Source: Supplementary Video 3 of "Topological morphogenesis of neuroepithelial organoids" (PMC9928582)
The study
The authors grow mouse embryonic stem cells as free-floating aggregates that become neuroepithelial organoids over four days. They use 3D imaging to measure tissue shape and the connectivity of the fluid-filled cavities (lumens), with or without drugs and retinoic acid.

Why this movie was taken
It is the live record of one organoid without retinoic acid (untreated); a companion movie shows a treated one. The organoid, from E14 cells in medium with 2.5% Matrigel, carries SiR-actin, a live dye for actin filaments, shown in grey (brighter means more signal). The authors used this signal to trace the organoid's outer boundary and the apical (lumen-facing) cell surfaces. Single panel, light sheet microscope. Each frame is a maximum intensity projection of a stack about 200 µm deep (planes 3 µm apart), so different depths overlap. One frame every 30 min; the printed clock runs from 3.5 to 51.5 hr, apparently counted from the day 2 treatment time. No scale bar in the frames shown.

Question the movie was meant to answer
How do the shape and the actin-labelled surfaces of an untreated organoid change between day 2 and day 4, and when?

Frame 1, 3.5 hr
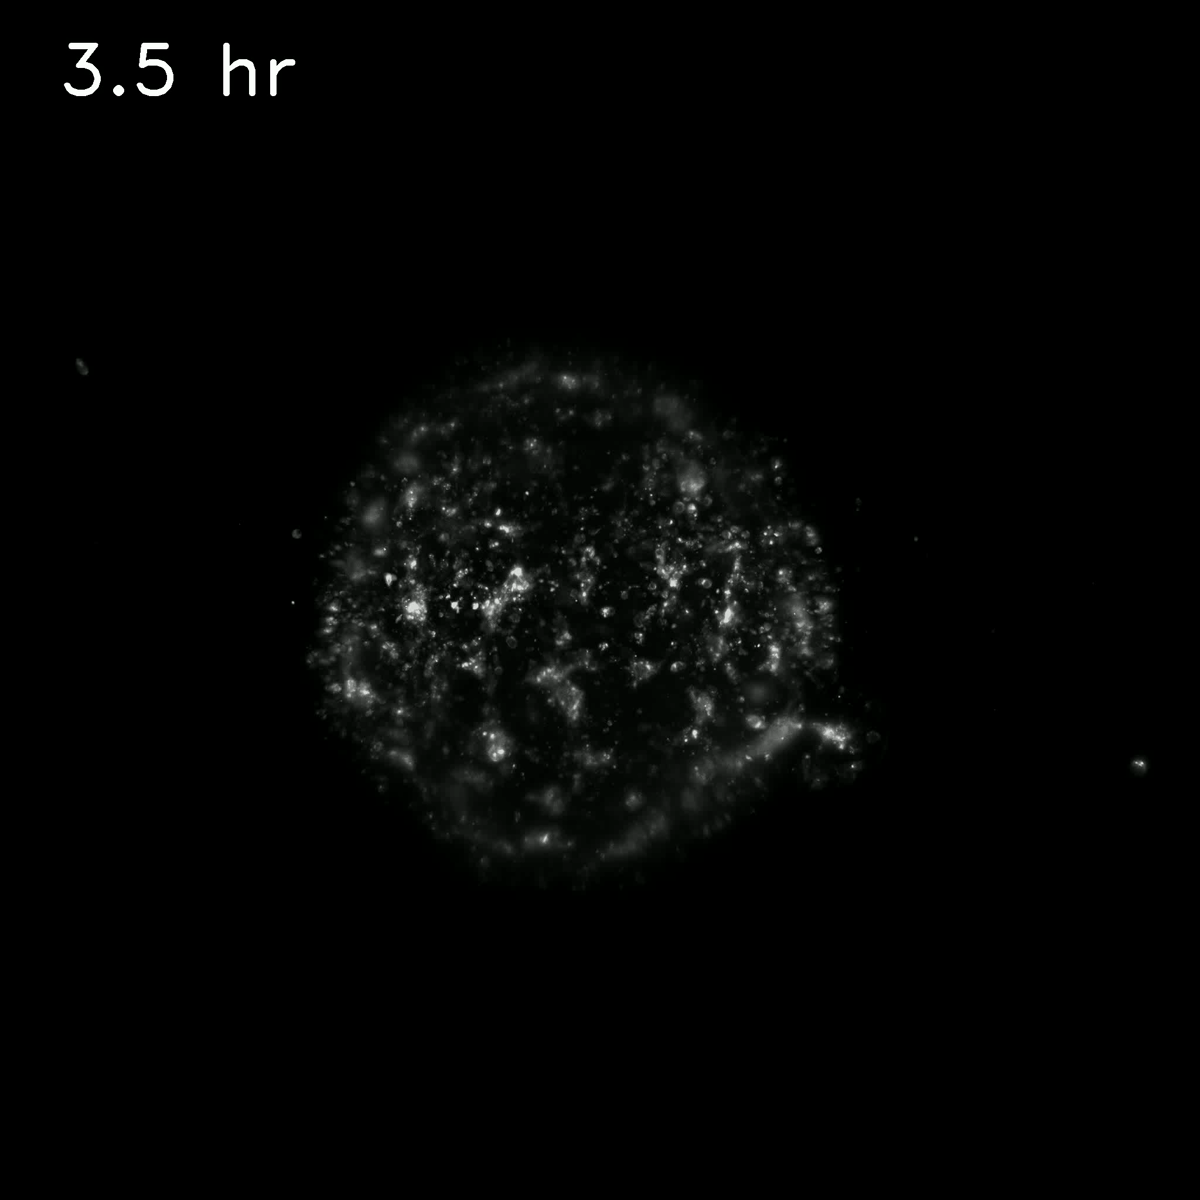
The organoid is a ball of mouse embryonic stem cells leaving pluripotency for a neuroepithelial fate. As they do so, neighbouring cells polarise together: basal sides rest on matrix, here supplied by dilute Matrigel, while apical sides gather actin, myosin and junctions around fluid-filled lumens. In other neuroepithelia, this apical actomyosin belt can constrict to bend the sheet, while division enlarges it and fluid secretion can inflate the lumen. The shape of the tissue, and whether its lumens stay separate or join, should depend on the balance of these processes. SiR-actin binds actin filaments, so apical surfaces should appear as concentrated signal. This untreated organoid shows what the tissue does without added retinoic acid.

At 3.5 hr the organoid is compact and nearly spherical, with a small cluster of cells protruding from one flank. Its actin is scattered in puncta and irregular patches, with short arcs along the periphery, and no long continuous apical surface can be traced. The larger internal patches may be early apical foci or small lumens, but the projection overlaps depths and cannot show whether they connect. Many small rings and bright dots are probably blebs, dying cells or internalised dye, and incomplete dye loading could also hide finer cortical actin.

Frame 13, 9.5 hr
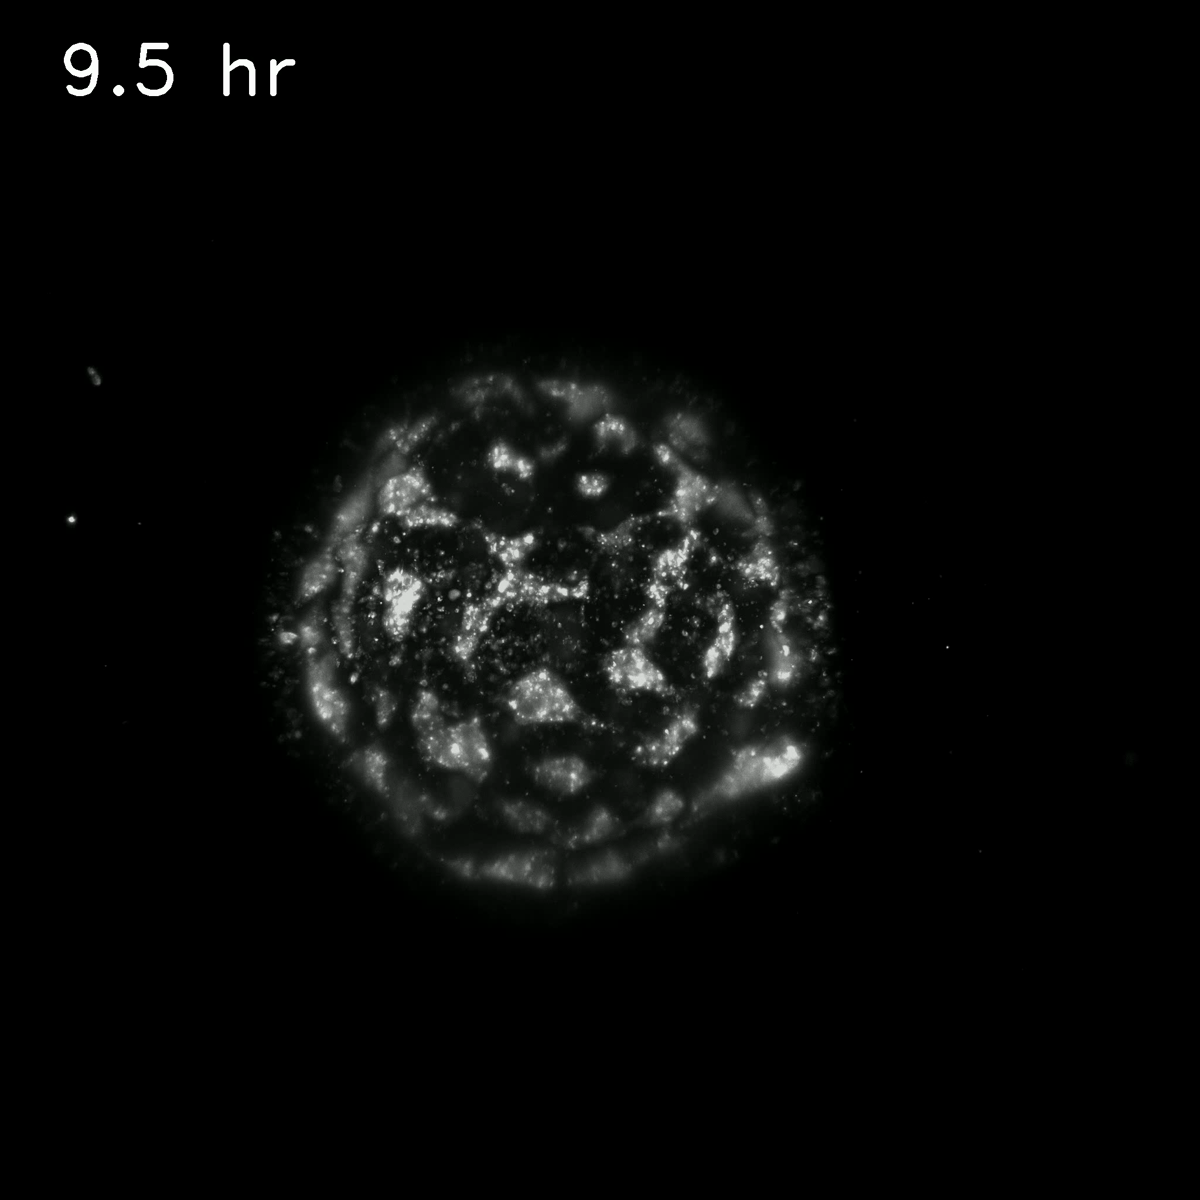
The cells are gathering actin into many separate apical domains, the step from a loosely organised aggregate toward a multi-lumen epithelium. Several faint foci from 3.5 hr persist and grow in place, becoming recognisable patches by about 6.5 hr and sharpening after 7.5 hr, while puncta between them thin out. This supports the earlier reading of those patches as early apical foci. Continued dye uptake could add brightness, but would not by itself explain the coalescence.

The dark gaps between patches are probably the bodies of polarised cells, each group sharing an apical surface around a small or still-closed lumen. From about 7.5 hr some domains lengthen, branch and appear to link into chains, perhaps as neighbouring apical surfaces meet; overlapping depths could mimic such joins.

The organoid's faint outer boundary widens by roughly 5–8% over the six hours, so internal reorganisation goes on alongside modest growth. The bright tip of the flank protrusion draws into the rounder outline, leaving a strong actin patch there, while a small weakly labelled cluster of rings, perhaps blebs or dying cells, stays attached outside it. Surface tension or cortical contraction could do the rounding.

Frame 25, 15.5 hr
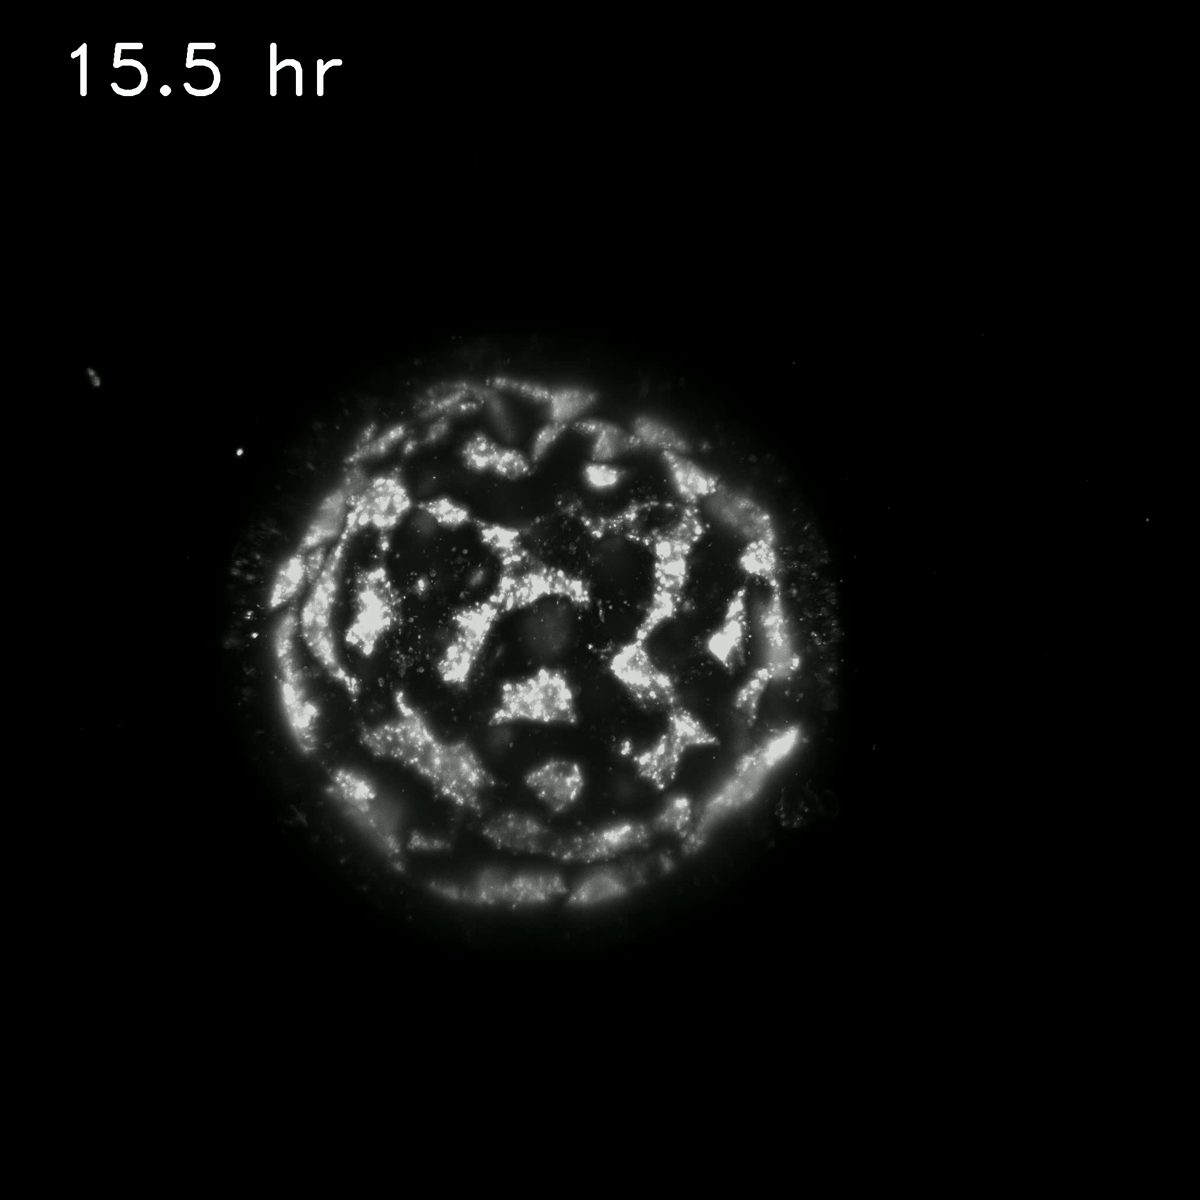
The apical domains are consolidating: scattered actin gathers into sharply bounded, mostly compact or branched surfaces. The puncta between them thin out, while most domains hold their places and brighten. This is probably neighbouring cells enlarging and aligning a shared apical cortex, through junction assembly and actomyosin tension, although dye accumulation may contribute to the brightness.

Connectivity changes both ways. One flank's string of patches becomes a nearly continuous chain by about 12.5 hr, retaining narrow necks, and a lower domain stretches into a long strip. Meanwhile the fine strands bridging the central branched domain to its neighbours thin or gather into thicker pieces. Links suggested earlier were therefore not all stable. Whether the lasting ones are open lumen fusions or only adjoining apical surfaces cannot be judged from this projection.

Near the margin, patches extend into arcs. A dim, smooth-edged layer lies outside them, so the arcs are most likely apical surfaces seen edge-on beneath an outer layer of cells whose own actin labels weakly, and the organoid's true boundary lies beyond the bright rim. That boundary stays round and widens by about 5–7%, so growth is steady but modest beside the surface reorganisation, without clear lumen inflation.

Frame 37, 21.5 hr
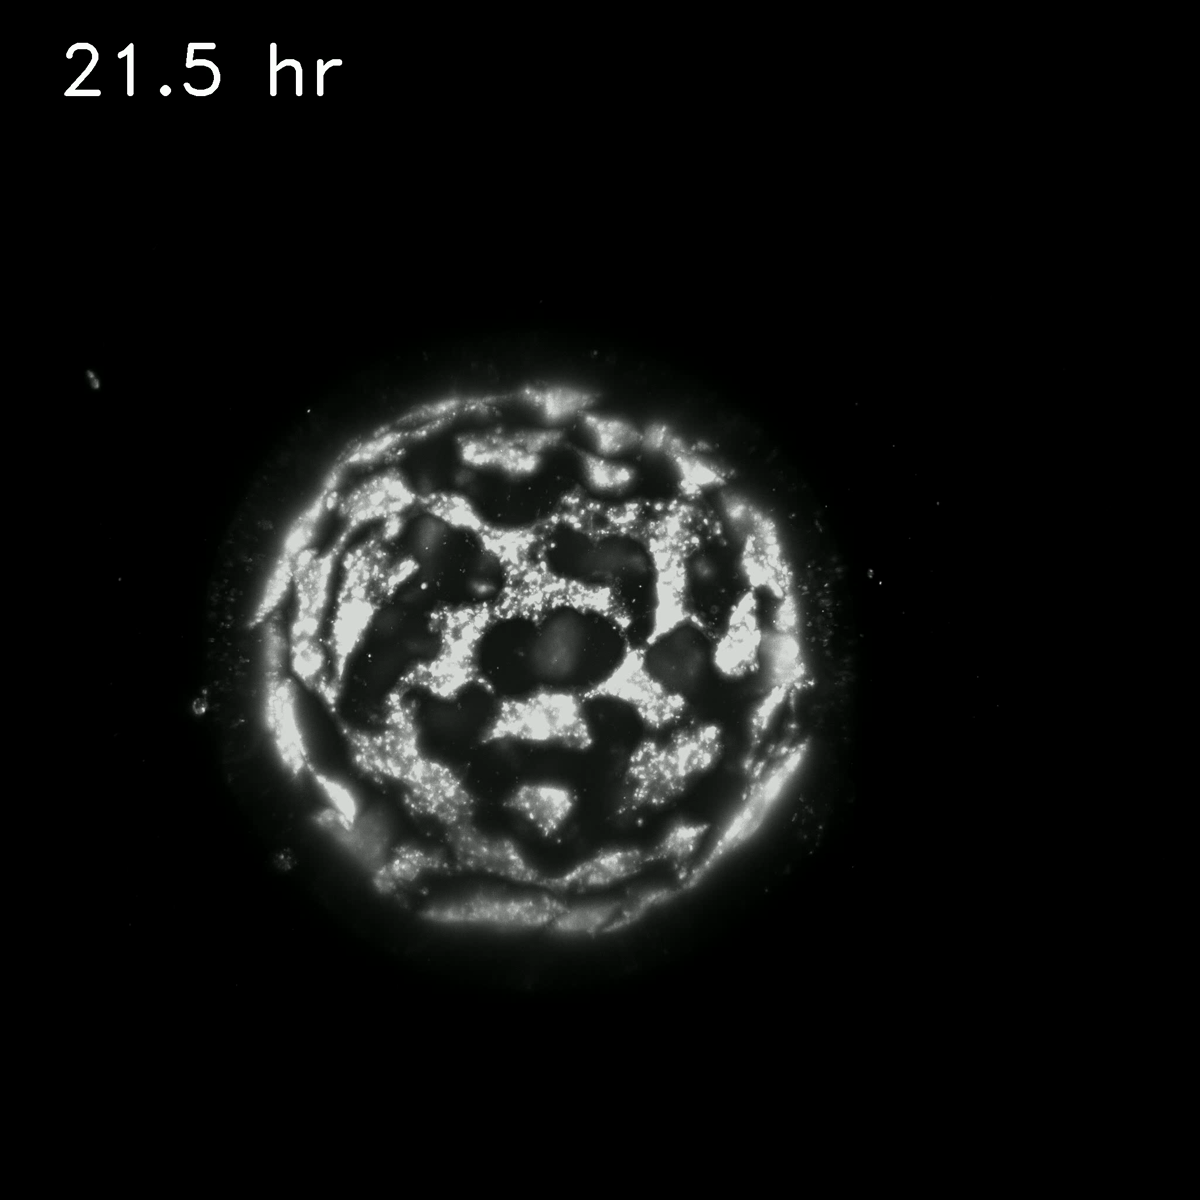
The apical domains are now spreading and meeting, so compact islands give way to a partly continuous network. The central branched domain broadens, especially after about 18.5 hr. By 20.5 to 21.5 hr its limbs reach the upper part of the neighbouring chain and approach the lower strip, while a thin strand closes toward the chain's waist. More cells are probably adding apical membrane and actin at domain edges, with junctional tension drawing neighbouring edges together; brighter dye could exaggerate the spread.

Remodelling also cuts links: the neck to the chain's lowest patch, which I had counted as lasting, is lost by about 18.5 hr, and two lower domains stay isolated.

The dark gaps become rounder and smooth-edged. They are probably groups of cell bodies bulging between apical surfaces, though folds could look similar. Peripheral arcs lengthen into a more continuous rim, still enclosed by the dim outer layer, and the organoid's outer diameter grows by another 5–6%. The authors' surface tracing of this organoid likewise turns from many separate pieces near 10 hr into largely one connected network by about this time, which favours real joining of apical surfaces over overlap alone. It does not show fluid passing between them. In epiblast spheres, lumens fuse by cell motion with little luminal pressure (PMC12238380), so fusion without inflation would be plausible here.

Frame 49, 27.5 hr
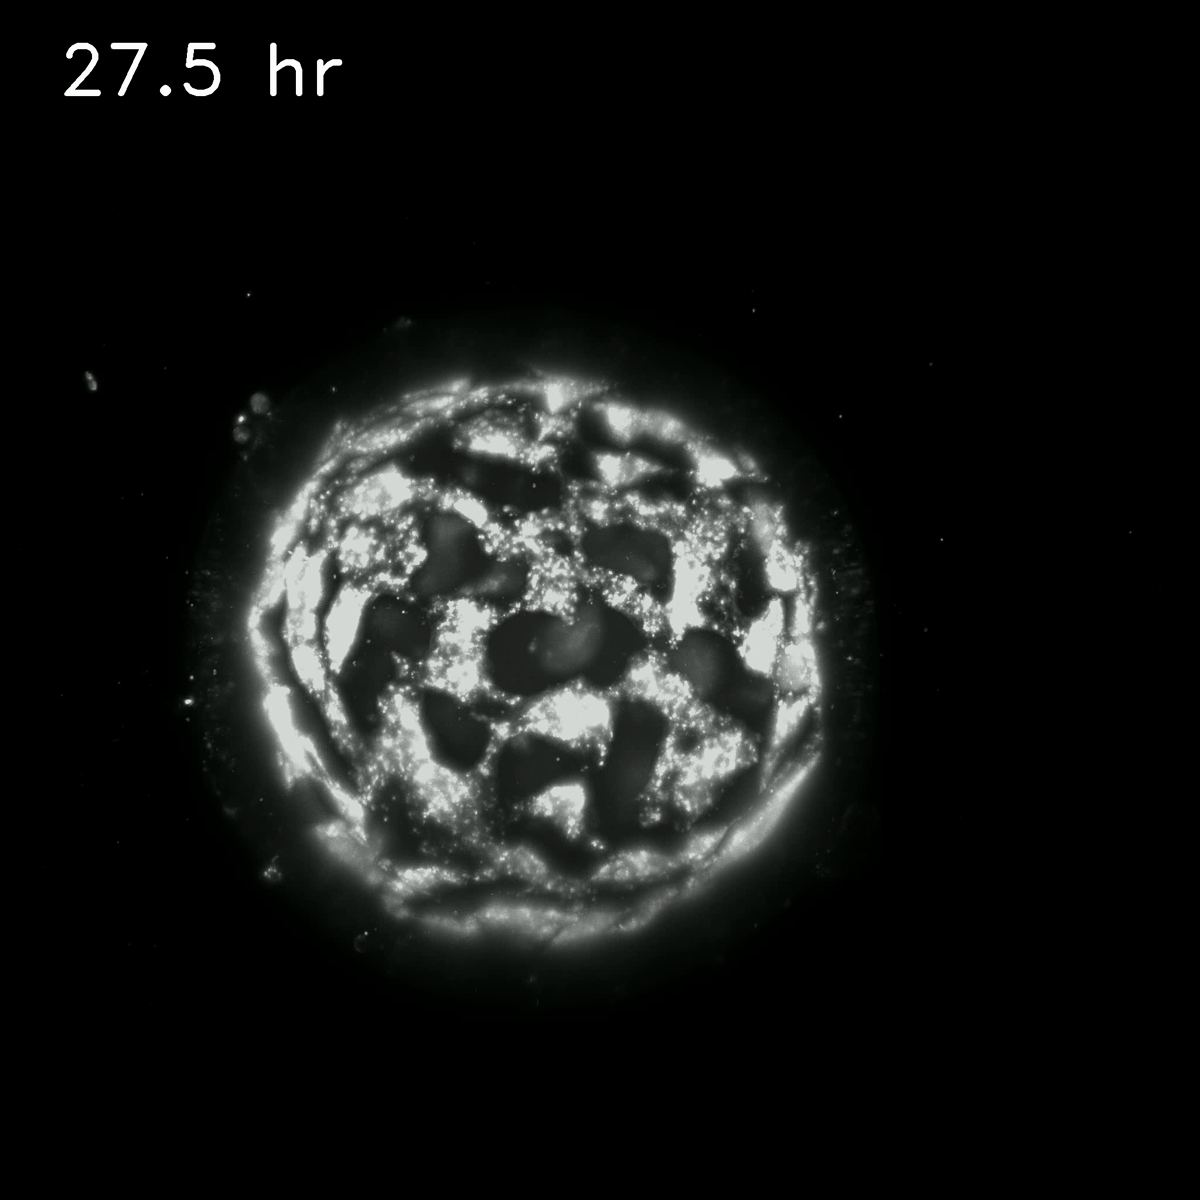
The apical network is remodelling in place, gaining links on one side and loosening on the other while its overall layout holds. From about 24.5 hr, a limb of the central domain extends toward the chain's waist and encloses the gap between them more completely. The chain's lowest patch spreads upward and, by about 26.5 hr, nearly or fully rejoins its neighbour, so the break noted earlier was probably reversible. On the opposite side, the limb I had described approaching the lower strip becomes more compact and stands apart from it, while a hooked domain rounds up. Local apical expansion and junctional tension could produce both outcomes as cells exchange neighbours.

The broad apical surfaces become more granular, perhaps through uneven apical protrusions, blebs or internalised dye. Near the margin, roughly parallel actin layers are clearer. They all lie inside the dim outer layer, so they are probably stacked or tilted apical surfaces near the organoid's edge, not its outer cortex.

The organoid's outer diameter grows by about 5–7%, keeping its earlier pace and its round outline, so gradual remodelling continues within a steadily growing tissue. The signal cannot show whether the linked surfaces enclose one open lumen.

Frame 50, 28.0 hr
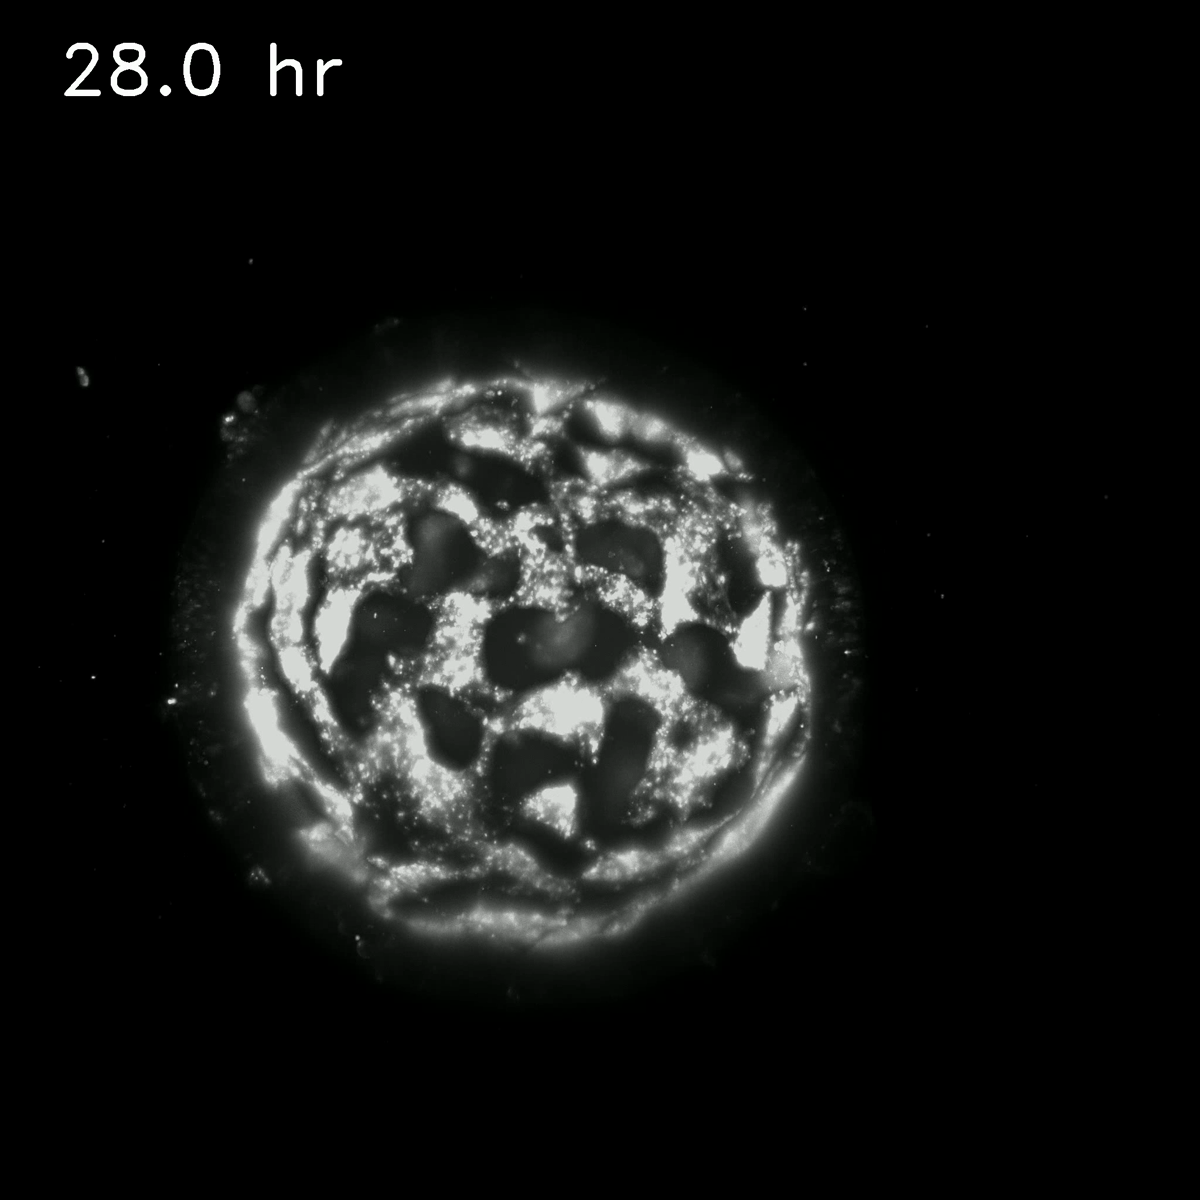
The apical network holds its layout over this half hour, so its remodelling is a matter of hours and these actin-rich surfaces are stable on shorter timescales. The central domain's limb still closes around the gap beside the chain's waist, the chain's lowest patch remains nearly or fully joined to its neighbour, and the small lower domain stays isolated. The persistence of these links slightly favours real contacts between apical surfaces, but it cannot show that the lumens beneath are open to one another.

The fine granules within the broad surfaces seem to rearrange while the domain outlines stay put. This would fit short-lived apical protrusions or moving vesicles on a junction-stabilised surface, although half-hour sampling cannot follow individual granules. The organoid shifts sideways together with nearby debris, so this is drift of the sample rather than migration, and its size and layered rim do not measurably change.

